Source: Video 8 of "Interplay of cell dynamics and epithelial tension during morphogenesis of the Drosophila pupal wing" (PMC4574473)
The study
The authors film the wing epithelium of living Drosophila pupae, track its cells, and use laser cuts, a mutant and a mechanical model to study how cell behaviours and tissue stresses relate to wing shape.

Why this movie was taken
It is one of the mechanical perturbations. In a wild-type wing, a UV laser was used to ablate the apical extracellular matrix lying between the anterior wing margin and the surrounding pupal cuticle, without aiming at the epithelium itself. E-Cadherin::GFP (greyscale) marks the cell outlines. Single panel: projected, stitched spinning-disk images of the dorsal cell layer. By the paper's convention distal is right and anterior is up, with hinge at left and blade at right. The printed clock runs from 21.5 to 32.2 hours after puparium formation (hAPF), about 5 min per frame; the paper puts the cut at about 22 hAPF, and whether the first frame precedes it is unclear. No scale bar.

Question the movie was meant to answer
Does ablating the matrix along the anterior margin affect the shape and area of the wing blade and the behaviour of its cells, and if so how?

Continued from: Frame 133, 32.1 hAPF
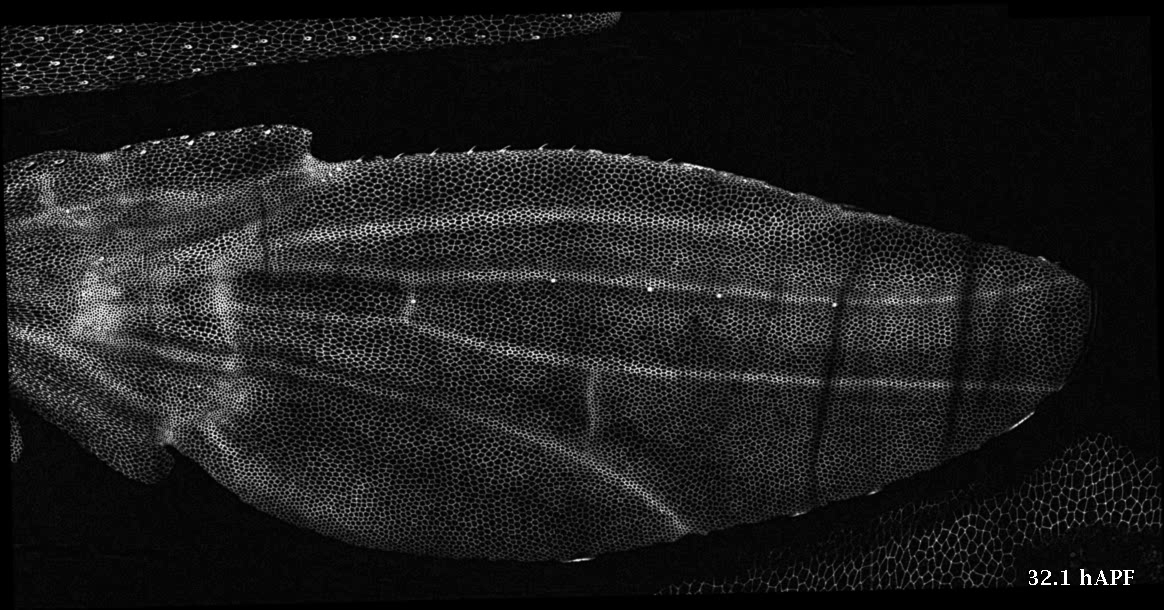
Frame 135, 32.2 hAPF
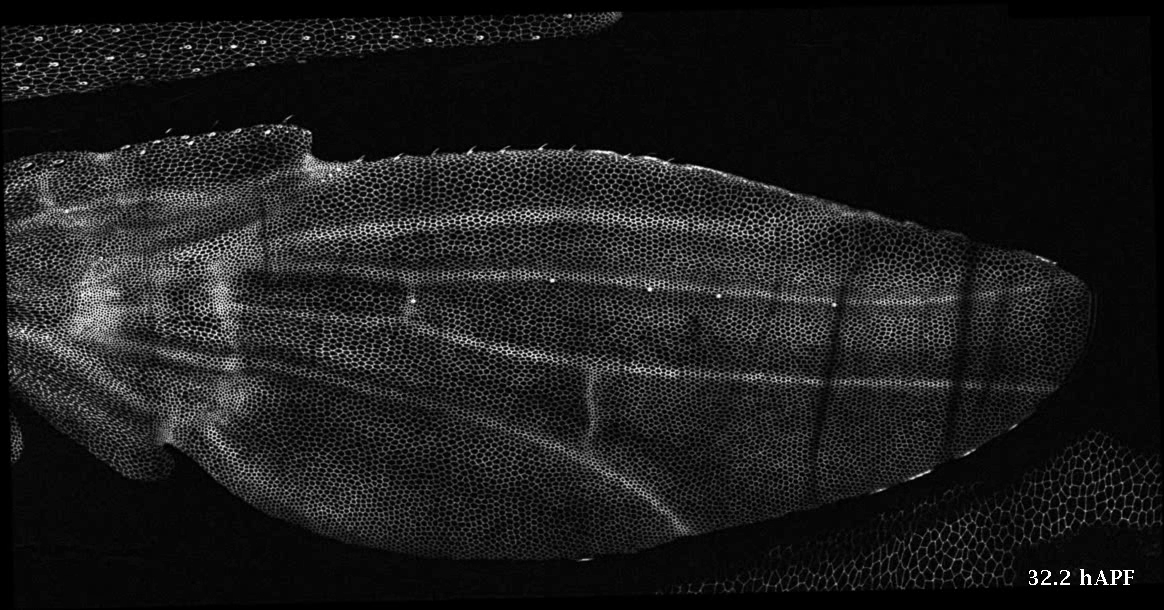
The blade epithelium is essentially at rest over these last few minutes. The L3 sensilla keep their spacing and move by no more than about the measurement error, and both margins, the tip and the hinge–blade arc hold their positions. This supports the earlier reading of a near-balanced state, in which residual hinge pull is resisted by the remaining attachments and by the blade's own stiffness, though so short an interval cannot exclude slow creep.

Intervein cells now have compact, fairly regular, often hexagonal apices. They have lost most of their earlier elongation in the distal and posterior blade, but the proximal blade keeps a modest proximodistal stretch. An uncut wing ends with similar elongation in comparable regions. In other wild-type wings neighbour rearrangement accompanies this relaxation (PMC10843330), so the same probably happened here. No cells are clearly rounding up for mitosis, consistent with the end of divisions.

Across the movie, the middle of the blade narrowed by about 11%, against 4–6% in an uncut wing over the same hours, while the stretch from the anterior crossvein to the most distal L3 sensillum was almost the same, 19% against 20%. Weakened anterior tethering therefore appears to cost the blade width rather than length, gradually and without tearing, though this compares single wings.

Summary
The hinge and blade form a continuous epithelium whose E-Cadherin junctions carry tension. From other work, hinge contraction pulls the blade against margin tethers (PMC7617321). At 21.5 hAPF the blade already tapered anterodistally and many cells were apparently rounding for division; by 23.1 few remained round. Hinge narrowing deepened the hinge–blade notches and drew the proximal blade toward the hinge. Blade cells elongated proximodistally, most strongly between about 23 and 24.3 hAPF, then relaxed until about 29. The L3 sensilla row lengthened about 9%, nearly all by 24.3, and afterwards mostly moved as a unit, so cells relaxed in tissue that kept its length, which implies rearrangement. The tip barely moved until about 24.3 and then retreated slowly. The mid-blade narrowed about 11%, with roughly four-fifths or more of this by 26.7. The anterior margin moved inward and the posterior margin hardly moved. Hinge shortening slowed after 29.4 and had stopped near the hinge–blade boundary by 32.1. Veins sharpened, and margin bristles emerged from about 28.7.

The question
Largely answered, by comparing this wing with the study's uncut and distally cut wings over the same hours. Length: from the anterior crossvein sensillum to the last L3 sensillum the blade stretches 19% here, 20% uncut and 0% after the distal cut, so anterior tethering is not needed for proximodistal extension. Width: the mid-blade loses about 11% here, 4–6% uncut and about 1% after the distal cut. One-sidedness alone is not the effect, since the uncut wing also narrows mainly from its anterior side. The effect is an anterior margin that moves inward two to three times as far, and a posterior shift of L3 that the uncut wing lacks. Area: the region distal to the anterior crossvein sensillum grows only about 3% from 21.9 hAPF, against about 14% uncut, and the whole blade loses about 4%. Cells: proximodistal elongation rises and relaxes much as in the uncut wing, with a similar or slightly lower peak, whereas it stays low after the distal cut. No frame shows an abrupt recoil. The anterodistal blade is already narrow in the first frame, so the cut and its fast response probably came before it. Each condition is one wing, and divisions and neighbour exchange were not tracked.

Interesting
1. Blade strain is graded. The gap between the sensillum near the anterior crossvein and the first L3 sensillum grows by 45% against 9% along L3. In the uncut wing the figures are 29% and 16%, so a gradient is normal but looks steeper here, although the total stretch is the same. Freed from anterior restraint, the proximal blade may deform more readily, and shear between vein tracks contributes. I am confident of the displacements, less of the cause. Cell tracking and local laser cuts in matched wings could separate these.

2. The extra narrowing lies behind L3, not on the released side. Tissue in front of L3 narrows by roughly 10–16% here and 7–14% uncut, but tissue behind it narrows by 8–18% here and hardly at all uncut. Releasing one edge may lower anteroposterior tension across the whole blade, letting posterior tissue shorten and draw L3 posteriorly. Some anterior narrowing may have preceded the movie, so I am moderately sure. Laser cuts that measure anteroposterior tension on both sides of L3, and a posterior matrix cut, would test it.

3. Regularly spaced bristles project from the proximal anterior margin from about 28.7 hAPF, although the neighbouring matrix was targeted. The margin cells there probably survived, and their differentiation may not need the intact tether. I am fairly sure they are bristles, but cannot confirm that the matrix beside them was removed. Labelling Dumpy and actin, with timing in uncut wings, would test this.

